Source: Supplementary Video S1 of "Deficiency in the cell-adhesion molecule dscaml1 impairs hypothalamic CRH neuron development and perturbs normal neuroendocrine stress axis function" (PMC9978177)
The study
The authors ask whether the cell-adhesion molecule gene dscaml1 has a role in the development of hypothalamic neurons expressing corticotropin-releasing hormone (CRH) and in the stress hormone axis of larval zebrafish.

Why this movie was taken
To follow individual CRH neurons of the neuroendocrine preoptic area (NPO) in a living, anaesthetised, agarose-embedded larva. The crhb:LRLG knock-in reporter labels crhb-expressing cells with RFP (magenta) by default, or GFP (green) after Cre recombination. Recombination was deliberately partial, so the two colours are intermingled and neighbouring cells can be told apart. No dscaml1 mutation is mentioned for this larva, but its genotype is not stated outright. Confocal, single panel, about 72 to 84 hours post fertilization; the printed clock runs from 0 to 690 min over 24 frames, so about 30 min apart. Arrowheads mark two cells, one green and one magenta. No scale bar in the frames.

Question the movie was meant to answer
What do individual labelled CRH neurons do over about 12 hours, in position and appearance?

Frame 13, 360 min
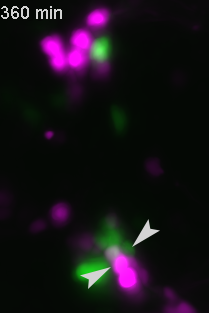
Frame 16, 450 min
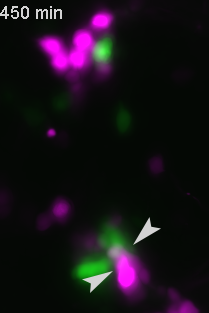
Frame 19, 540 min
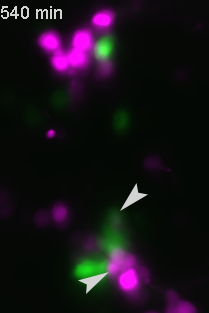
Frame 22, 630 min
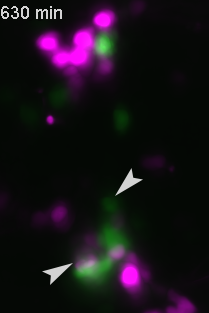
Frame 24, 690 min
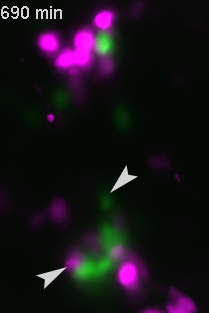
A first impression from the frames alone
A settled CRH neuron narrows, dims, becomes ring-like and is carried several soma widths past stable neighbours. The frames show a bright soma tapering by frame 16, still separate but small and narrow in frames 17-18, dim and displaced in frame 19, a small body in frame 20, a hollow ring in frame 21, a cap in frame 22 and a small remnant in frames 23-24. The large RFP neighbour stays bright throughout, so bleaching, focus loss or whole-tissue drift cannot explain it. Shrinkage followed by dimming, a ring and stop-and-go transport is the order expected for apoptosis and then phagosomal uptake. Death and the phagocyte are inferred. Loss of a CRH neuron that had been expressing strongly would mean the population is pruned while the stress axis is starting up.

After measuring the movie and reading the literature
Dying stress-hormone neuron is carried away
In one living zebrafish larva, one brightly labelled stress-hormone (CRH) neuron that had kept its place for over eight hours suddenly dims and is moved about 18 micrometres past its neighbours; the authors already read this as a dying cell probably carried off by a microglial cell, and neither the death nor the microglial cell can be seen directly in this movie.

Untested first: this movie has no death reporter and no microglial label, so the death of the cell, its carrier and the order of events are inferred. The finding rests on one RFP neuron in one larva.

CRH neurons drive the stress hormone axis. The first reader saw one of them narrow, dim, turn ring-like and be carried off. The core is real. Relative to its large RFP neighbour, the cell moved about 7 px in 510 min, then about 53 px in the last 180 min, in uneven steps. The bar of Fig 5H'' makes that about 18 um. Its red signal, clipped at 255 until frame 18, fell to 209 in the next frame and about 149 by the end, while the neighbour stayed at 255. Control cells exclude bleaching and drift.

Several details went against the first description. Narrowing is modest by area, once the neighbour's own shrinkage is allowed for, and unclear by width. The ring is a single-frame crescent. GFP neighbours are pushed aside rather than stable. Total red of the group hardly falls, though clipping makes this uninformative. In frame 19 a second red peak lies near the cell's old place. A dim neighbour found there in frames 1-6 and again in frame 20 explains most of it, but a fixed-offset test failed, so some doubt about identity remains.

Video 2, with green CRH neurons and magenta microglia, gives one supporting event: a microglial cell covers the marked soma, and one frame later the author's mark lies in its vacuole about 75 px away, with a faint green remnant, 50 against 22 before and after. The fall in green there overstates the loss of reporter, because the mark leaves a bright cluster and the display scaling changes. No movie without microglia exists, so the negative control cannot be checked.

The paper already says this. Fig 5H-H'' shows these two cells, and the text calls them 'likely dying cells being carried away by microglia', confirmed in three of five animals. Fig 6 reports that 16.41% of tracked wild-type cells are lost, fewer in mutants. Other zebrafish studies describe the same clearance elsewhere. Pruning of the CRH population is the authors' own conclusion and cannot be drawn from one cell.

What remains is one coincidence, a GFP and an RFP neuron leaving within about an hour in different directions, and one unmarked RFP body that shrinks. Neither supports a new claim.

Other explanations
1. Identity switch at frame 19: the moving body is another or only part of the marked cell (about 5%). For: two red peaks, one near the old place; failed fixed-offset test. Against: dim neighbour resolved in frames 1-6 and 20-24; the bright cell never reappears at its site; the body is continuous in frames 20-24.
2. Live uptake, or a phagocyte other than a microglial cell (about 4%). Not excluded in Video 1; Video 2 makes microglia likelier.
3. Live neuron migrating (about 3%). For: net directed movement; total clipped red hardly falls. Against: over eight hours of stability, sudden dimming, crescent, small end body.
4. Bleaching, focus drift, rescaling or splicing (under 1%). Against: neighbour and upper cluster stay bright, little drift, no duplicate frames.
Phototoxic instead of developmental death is a question of cause and is untested for this cell. In the sparse two-photon series with recovery between sessions, 16.41% of WT cells were still lost.

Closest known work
PMC9978177 (opened; the source paper) is the nearest: same movie, same cell, same explanation, plus a microglial movie and cell-loss counts. Left as new: only measurements and minor description.

PMC9674339 (opened, passages): zebrafish tectum, 3 dpf; microglia form phagosomes on apoptotic neurons at branch tips or at the cell body, and branch-tip phagosomes (branches about 20 um) move to the cell body. Same kind of event; other region, microglia and death labelled, 30 s sampling.

PMC4553390 (opened, passages): laser-killed zebrafish spinal neurons are engulfed within 20-30 min and annexin signal is later carried away. Same sequence; induced death.

PMC9051542 (opened, passages): microglia near mouse CRH neurons prune synapses; synapses, not whole neurons.

Mazaheri et al. 2014: cited by the source paper, not found in my search, not opened.

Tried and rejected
Bleaching, rescaling, drift and duplicate frames: rejected. Taper by frame 16: not measurable. Row width: no clear narrowing at frame 17. Total group red: uninformative because clipped. Dim neighbour at a fixed offset: failed, replaced by peak detection, which found it in frames 1-6 and 20. Video 2 drop 185 to 43 as a pure loss of reporter: withdrawn, since the mark leaves a bright cluster and scaling changes. Ring as proof of a phagosome: rejected, one frame. GFP cell brightness at the arrow tip: contaminated, position only used. First script failed on a missing module.

